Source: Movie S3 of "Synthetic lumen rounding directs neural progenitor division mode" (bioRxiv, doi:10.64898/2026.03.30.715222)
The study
The authors grow cerebral organoids from human induced pluripotent stem cells, manipulate Shroom3, a regulator of actomyosin at apical junctions, and ask how tissue geometry relates to the behaviour of neural progenitors.

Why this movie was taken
It follows lumens during light activation of OptoShroom3, a split Shroom3 whose two fragments (GFP-N-Shroom3-iLID and SspB-mCherry-C-Shroom3) bind each other under blue light. Green is GFP-N-Shroom3-iLID, which sits constitutively at the apical surface and so outlines the lumen; the other fragment is not shown. Two neural buds are shown side by side, both illuminated: left from a day 12 organoid, right apparently from a day 14 organoid (inferred from caption order). Local 488-nm stimulation on a confocal microscope, given for day 12 as cycles of 9 min on and 1 min off. The printed clock runs from 0 to 60 min. Scale bars 10 µm; the two panels are at different magnifications. There is no non-illuminated control in this movie.

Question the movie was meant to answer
Does the lumen outline change in size, shape or position during 60 min of photostimulation, and if so, how?

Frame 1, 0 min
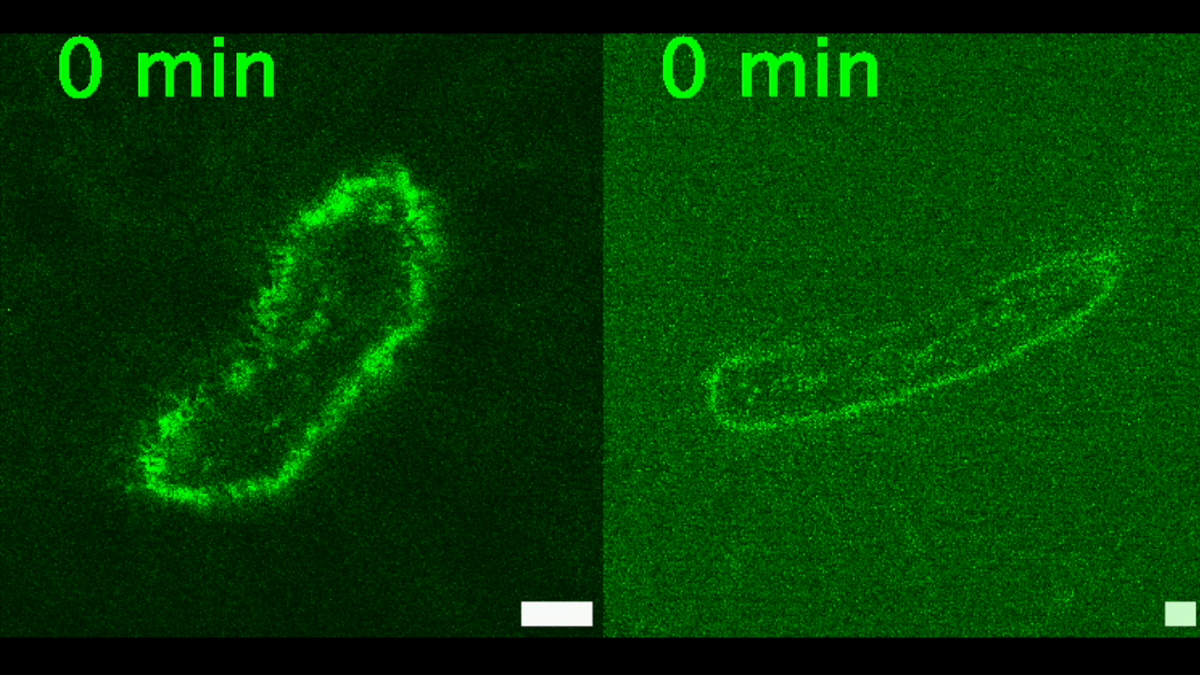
Each bud is a neuroepithelium wrapped around a fluid-filled lumen. Its neural progenitors are elongated cells whose apical ends face the cavity, joined by adherens junctions and a belt of actomyosin. Native Shroom3 recruits Rho kinase to those junctions, and the kinase activates myosin II so that the belt tightens and the apex narrows. OptoShroom3 splits this task: the GFP-tagged half waits at the apical surface, and blue light makes its iLID domain bind SspB, bringing in the C-terminal half that engages Rho kinase. The experiment asks whether apical tension switched on in this way reshapes a lumen that is also held by its fluid and the surrounding tissue.

At the start, GFP-N-Shroom3-iLID lines both cavities, so the progenitors are polarised and the anchor is in place; its position alone does not report contraction. The day 12 lumen is an open, elongated cavity about 60 µm long, and the day 14 lumen is a longer, slender one of about 140 µm. One long wall of each is patchy, with signal spreading inward, probably where the apical surface tilts through the optical section. The 488-nm light that excites GFP also activates iLID, so this frame is the start of stimulation, with no resting baseline before it.

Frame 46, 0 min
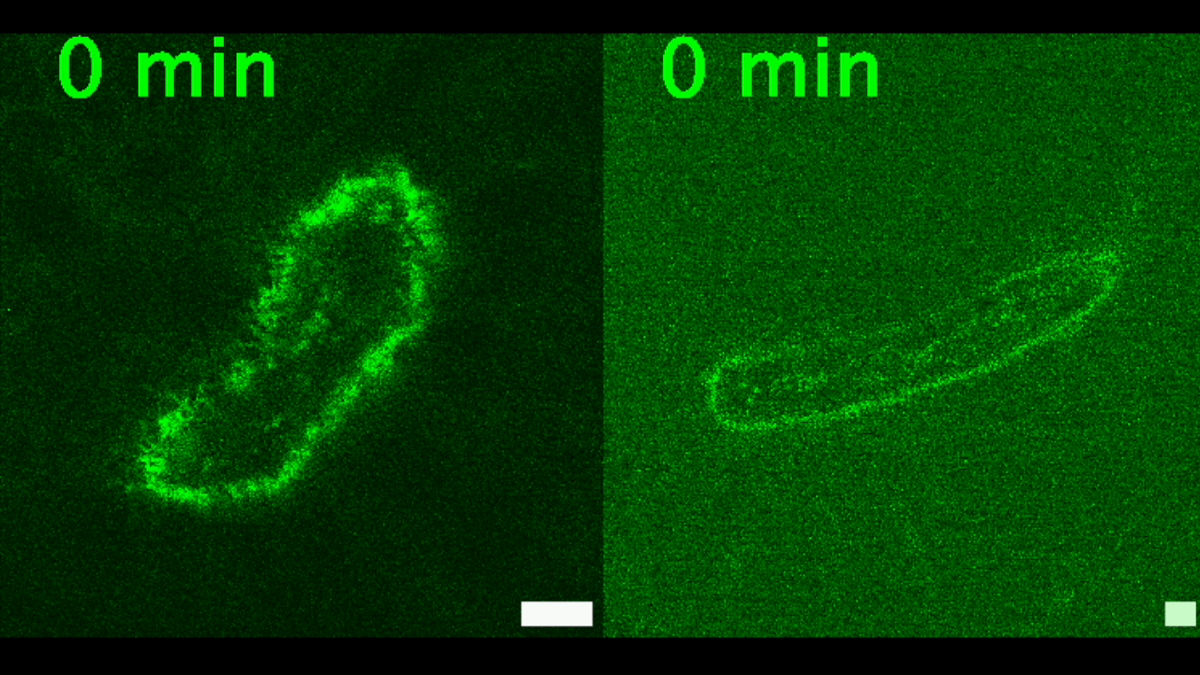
Neither neuroepithelium has had time to respond: the clock still reads 0 min, and the GFP-N-Shroom3-iLID outline of both lumens is unchanged down to its fine speckle, so this is the opening image held on screen rather than a second moment in the tissue's life. The unchanged day 12 and day 14 outlines therefore do not show that the progenitors resist apical tension, and they cannot serve as a resting baseline or a measure of how much a lumen drifts by itself.

In other work, iLID and SspB bind within seconds of blue light, and OptoShroom3 constricts apices in cultured epithelia over minutes. If these progenitors behave similarly, a response should have time to appear within the 60 min, but it can only be judged once the clock advances.

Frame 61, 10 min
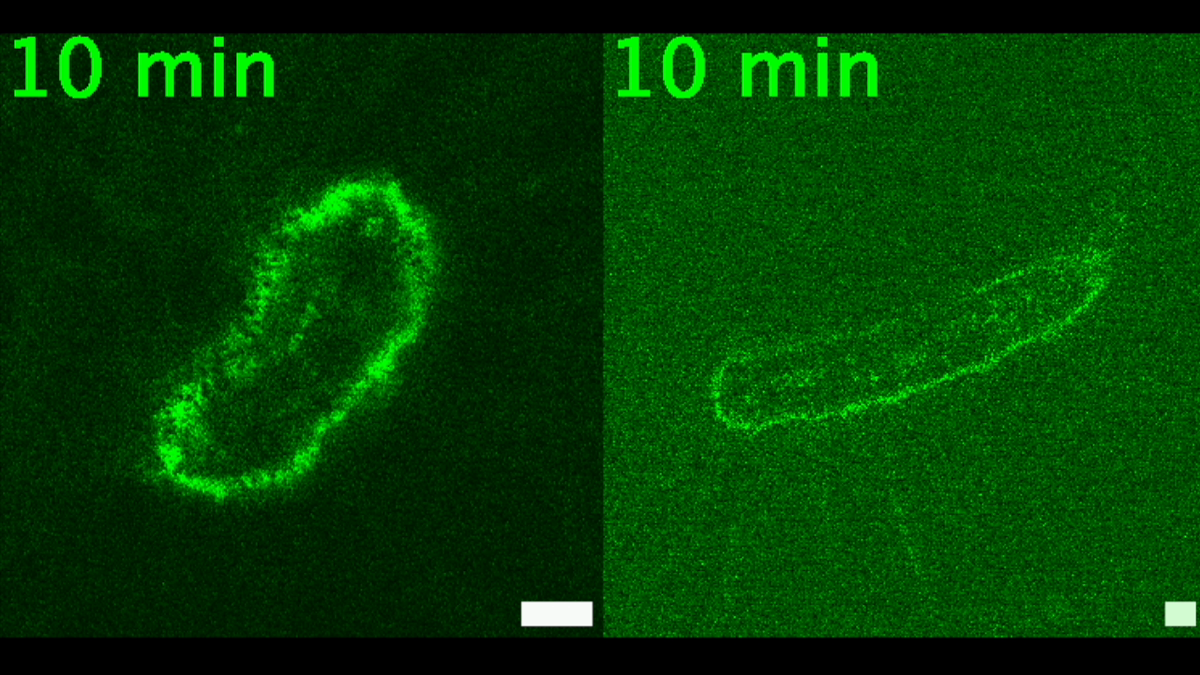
Both neuroepithelia have pulled their lumens shorter during the first 10 min of stimulation, the direction expected if recruited Shroom3 is tightening the apical belts. The day 12 lumen loses about 5 µm, close to a tenth of its length, with both ends drawing inward, which a simple sideways drift would not produce. Its waist fills out by about 4 µm, mainly on the patchy side, so the sectioned area hardly changes and the cavity becomes rounder instead of emptier. Probably many progenitors are narrowing their apices together, shortening the lining around fluid that cannot leave quickly.

The day 14 lumen shortens less, by about 4%, mostly from one tip, and keeps its width.

GFP-N-Shroom3-iLID stays apical, so the progenitors keep their polarity. Outside the day 14 lumen, faint straight lines run away from its long wall, the direction in which progenitors stretch from apex to base, so they are probably single brighter cells seen along their sides. They are clearer than before and the patchy day 12 wall looks more continuous, so the tissue may also have shifted through the optical section; without an unlit control, contraction remains the likely but unproven cause.

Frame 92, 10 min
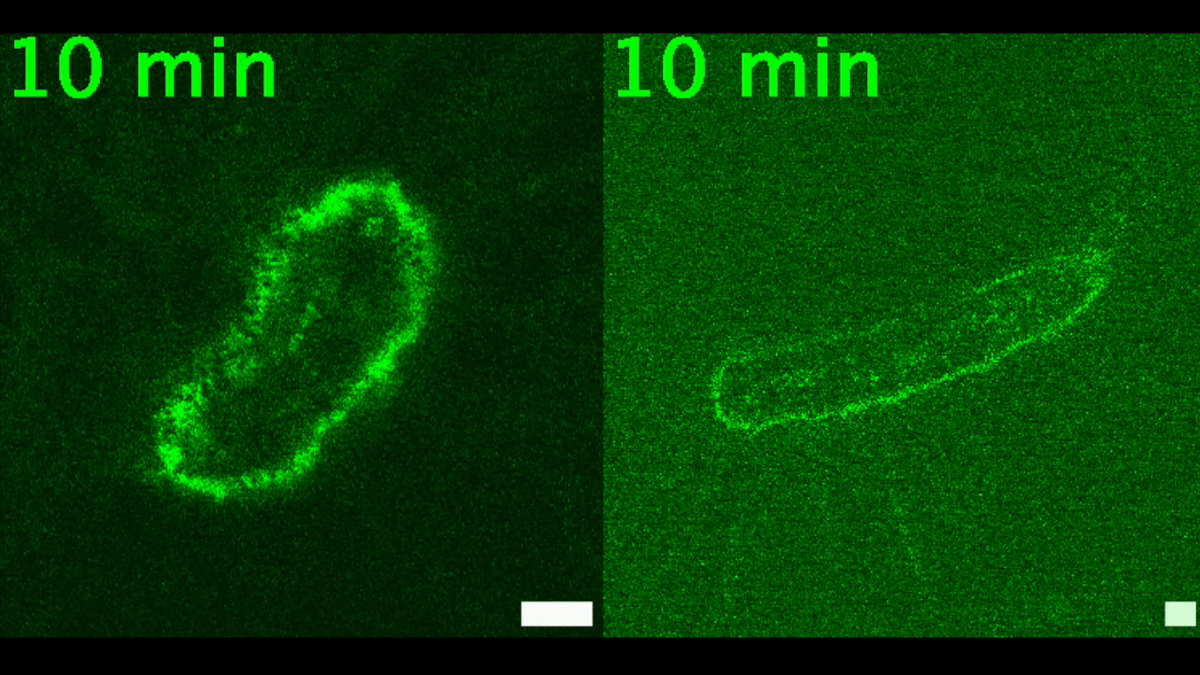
Neither neuroepithelium has moved on from its 10 min state: the clock still reads 10 min and the GFP-N-Shroom3-iLID outline of both lumens repeats down to its speckle, so this is the same image held on screen. The match therefore does not mean that the progenitors' apical contraction has stalled, or that lumen fluid has begun to resist further shortening.

If the tissue is sampled only about every 10 min, the shortening already seen could have been a quick pull that soon levelled off or a steady creep, and these images cannot separate the two. The next advance of the clock is the useful test. Continued shortening would suggest that apical tension is still outpacing the resistance of fluid and surrounding tissue, whereas little further change would suggest an early balance between them, or that part of the first change was a shift through the optical section.

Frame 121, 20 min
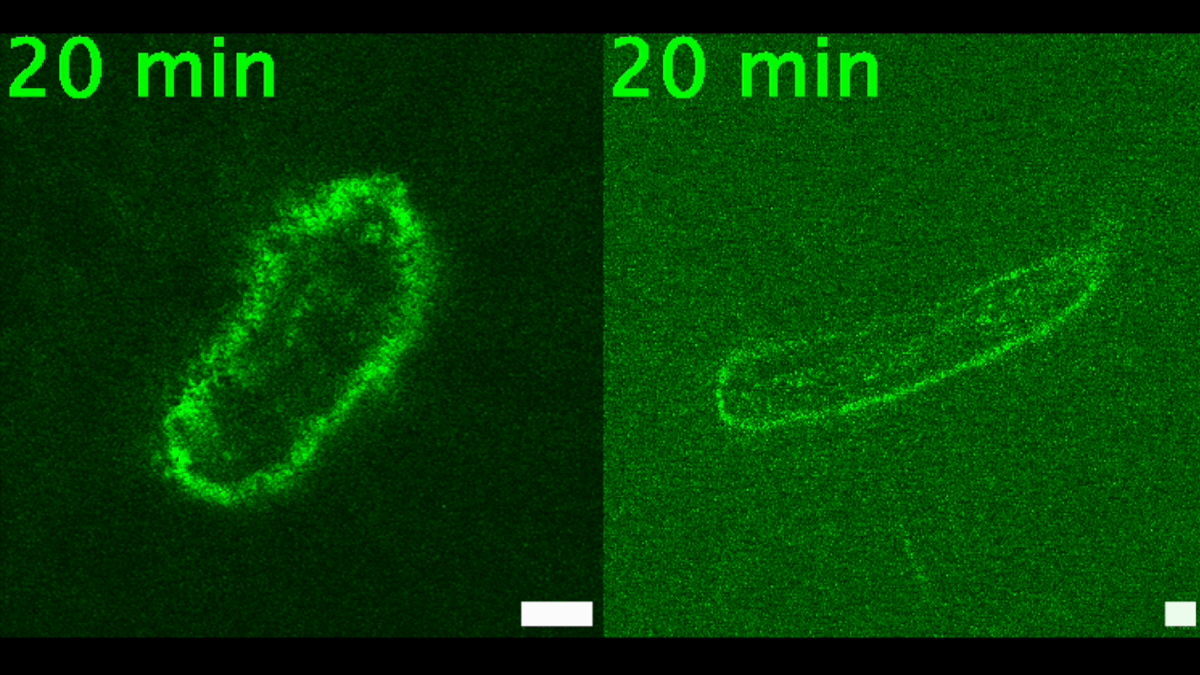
Shortening of both lumens has slowed sharply, so most of the pull seen so far came in the first 10 min. The day 12 cavity keeps nearly the same length, and its lower end draws in on one side by only 1-2 µm. The day 14 cavity shortens by about 2%, close to what can be resolved here, and keeps its width.

A quick pull that then decelerates fits what stimulated cells do in a cultured epithelium, where apical area falls fastest in the first minutes of light (PMC9474505). Here it suggests that apical tension is coming closer to balance with trapped fluid and surrounding tissue, although the first change may have included settling or a shift in focal plane. The day 12 GFP-N-Shroom3-iLID band is broader and softer along the upper smooth wall, more likely a tilted or slightly defocused apical surface than recruitment of more protein. One radial line outside the day 14 lumen is still visible but slightly displaced, as expected if that tissue is moving a little.

Both linings remain closed and apical, so the progenitors bear any added tension without visible loss of polarity.

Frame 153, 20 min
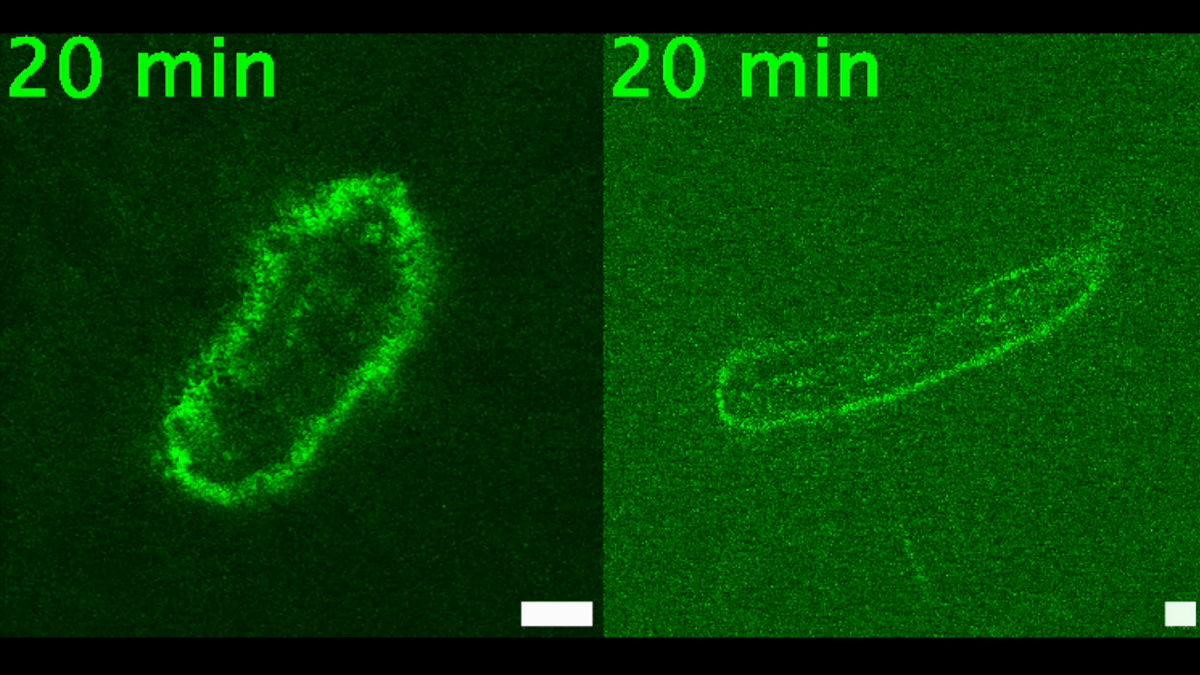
Neither neuroepithelium has moved beyond its 20 min state: the clock has not advanced, and the GFP-N-Shroom3-iLID outline of both lumens repeats down to its speckle, so this is the same image held on screen. The match adds no support to the idea that apical tension has reached balance with fluid and tissue; that still rests on the single comparison between 10 and 20 min.

The next advance of the clock can test it. If the progenitors are holding a steady tension against trapped fluid, both lumens should keep their shortened lengths. A slow further loss of area would suggest that fluid is leaking out or that the surrounding tissue is yielding, while a return toward the starting length would suggest that the contraction is relaxing under continued light, or that the first change was partly a shift through the optical section.

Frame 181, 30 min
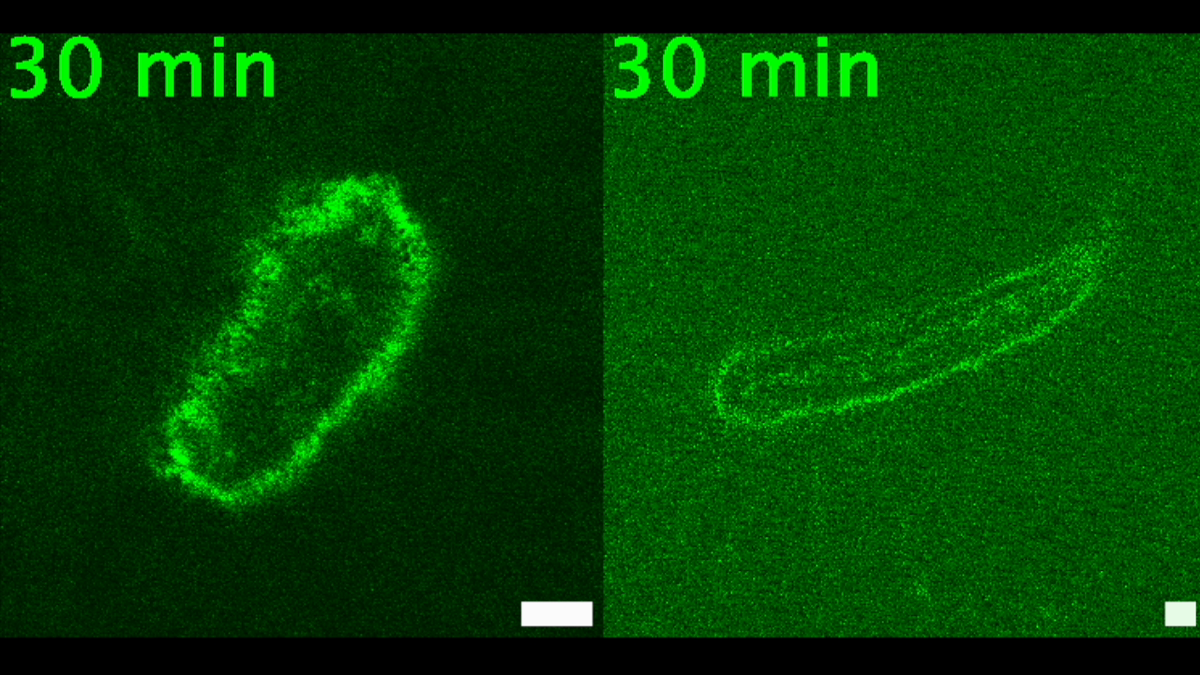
Both neuroepithelia now hold their lumens near the shortened size, the result expected if apical tension is balanced by trapped fluid and surrounding tissue. Under continued stimulation the day 12 cavity keeps its length and width to within about 1 µm, the day 14 cavity keeps its length, and neither lumen clearly re-lengthens or collapses. That argues against rapid relaxation or fluid loss, though a small change in volume could go unseen in a single section.

The day 12 progenitors show a thinner GFP-N-Shroom3-iLID band along the upper smooth wall, supporting the view that its broadening at 20 min came from tilt or focus rather than recruitment. In day 14, the patchy wall is more continuous and a second faint line runs inside it. The radial line outside this lumen has faded except far from the wall, while a parallel one nearer one end is now visible, as if different elongated progenitors were passing through focus. The tissue has probably shifted slightly through the optical section, exposing a sloping or folded apical surface; a newly formed fold is less likely.

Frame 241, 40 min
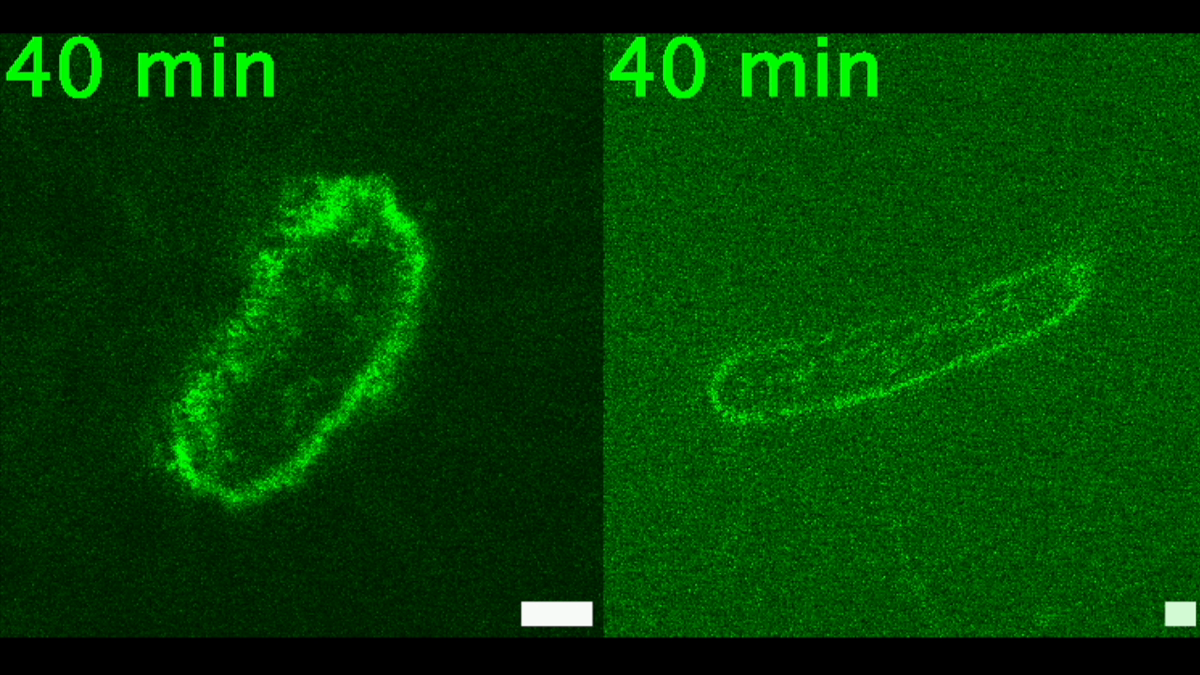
Both neuroepithelia let their lumens shrink a little further, so the plateau seen at 20 and 30 min is not complete. The day 12 cavity shortens by another 1-1.5 µm, drawing in slightly at both ends, and its upper smooth wall and opposite lower corner each move inward by about 1 µm. This fits progenitors tightening their apices slowly after the early pull, but each step is small enough for a shift in section to produce it.

The day 14 lumen shows the larger change. One tip draws in by roughly 2-5 µm while the other moves only about 1 µm the same way, so drift accounts for part of the movement and the cavity is probably a few micrometres shorter. Its smooth wall also moves inward by 1-2 µm along most of its length while the opposite wall hardly moves, so it becomes narrower. If the section is unchanged, apical tension is now displacing fluid along the cavity or out of it; a section nearer the lumen's tapering edge would look similar. The inner line has broken up and the faint tail beyond one tip is weaker, which further weakens the idea of a newly formed fold and shows that some shift through focus is occurring.

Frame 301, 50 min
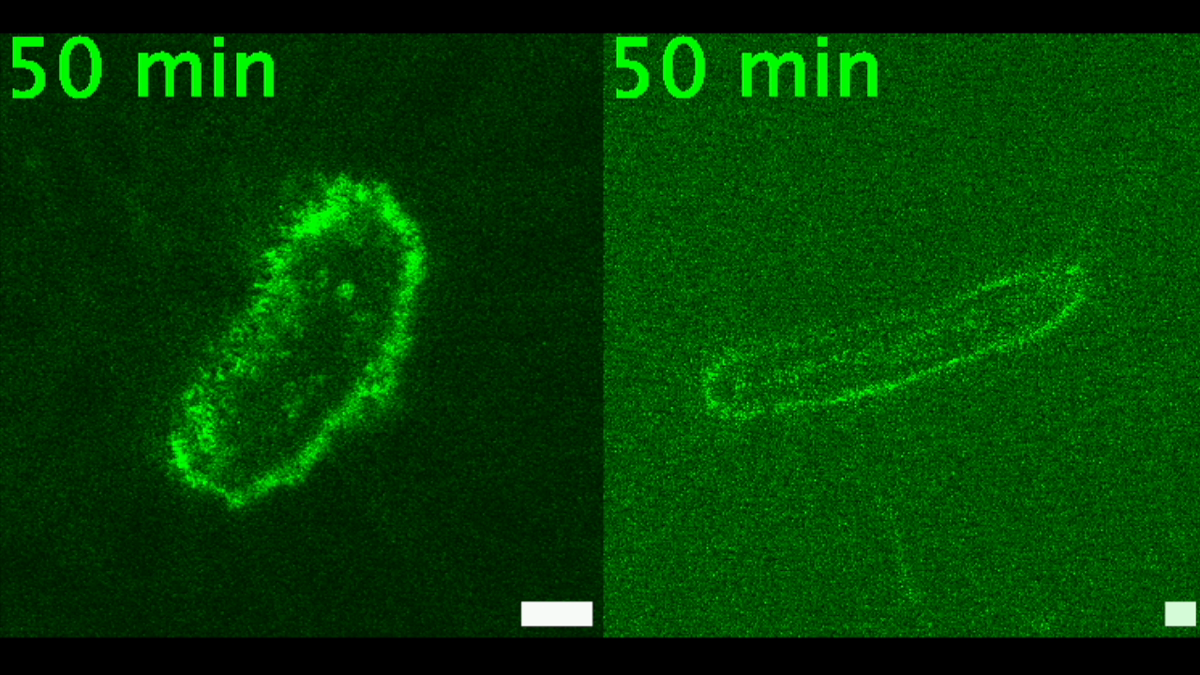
Both neuroepithelia keep their lumens open under sustained stimulation while narrowing them slightly. The day 12 cavity shortens by less than 1 µm, but its smooth wall draws inward by about 1-2 µm midway along, its lower end becomes more angular, and its sectioned area falls by about 5%. This fits a slow apical tightening with a little fluid lost or displaced, though a shift in section could account for it.

The day 12 progenitors also show small rings of GFP-N-Shroom3-iLID along the patchy wall, probably junctions around individual apical ends where the surface tilts into view. That supports the earlier tilt explanation, but does not measure apical narrowing. A round spot in the lumen, faint before, is now bright; it may be an apical protrusion or shed membrane.

The day 14 lumen keeps its length, with both tips moving 1-2 µm the same way, so the bud is drifting along its axis. Its smooth wall moves inward by another 1-2 µm near the trailing and middle parts, with little matching movement of the opposite wall, so the cavity is narrower again. The radial line outside it is clear once more, so tissue is also moving through focus and a changed section could contribute to the narrowing.

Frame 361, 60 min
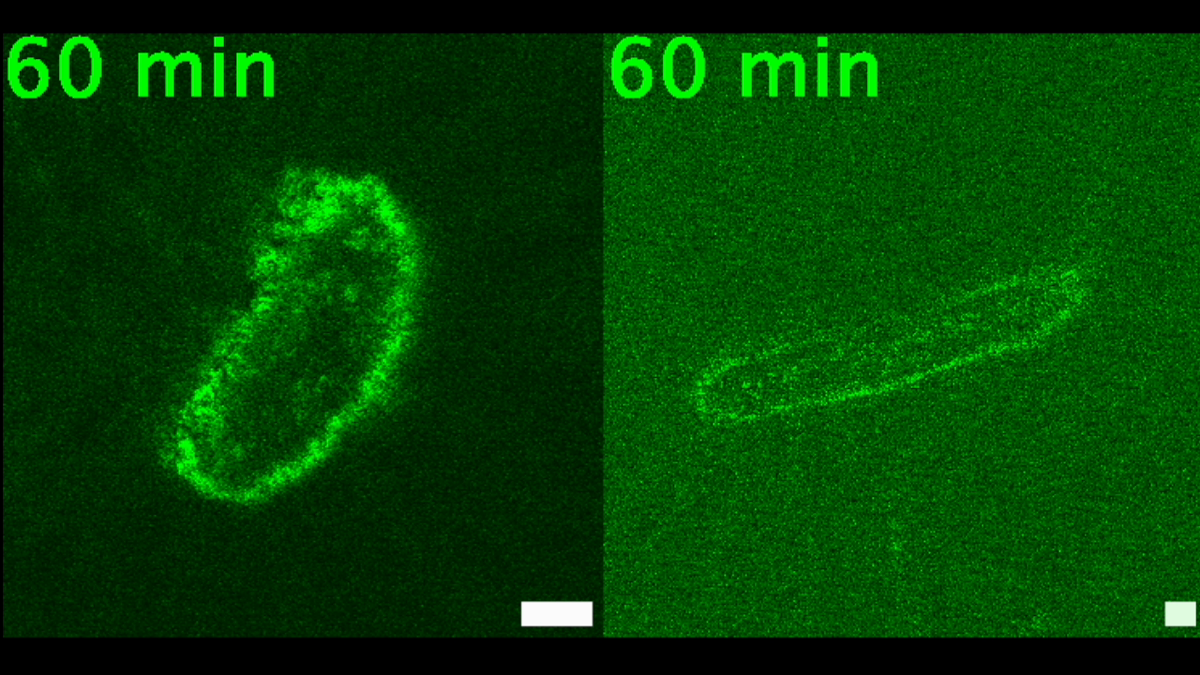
Both neuroepithelia finish the hour with open, polarised lumens and no late collapse. The day 12 cavity keeps its shortened length, but its angular lower end rounds off, the inward bend in its smooth wall largely straightens, and its sectioned area returns to about the starting value. This weakens my suggestion of slow fluid loss: the dent was reversible, or came from a shift in section. The lumen has therefore become shorter and rounder more than smaller.

Along the upper patchy wall, GFP-N-Shroom3-iLID now marks a mesh of junctions reaching about 3 µm further out. This is probably a sloping apical sheet entering the optical section, not progenitors moving outward. The luminal spot dims, as expected if it too is leaving focus.

The day 14 lumen extends by 2-3 µm at one tip while the other stays or shifts slightly the same way, so part of this is drift and at most a little length is regained. It remains about 6% shorter than at the start and about 3-4 µm narrower. Progenitors tightening their apices could produce this smaller section, and so could a section nearer the lumen's edge; without an unlit control, light-driven apical tension remains only the likely cause in both buds.

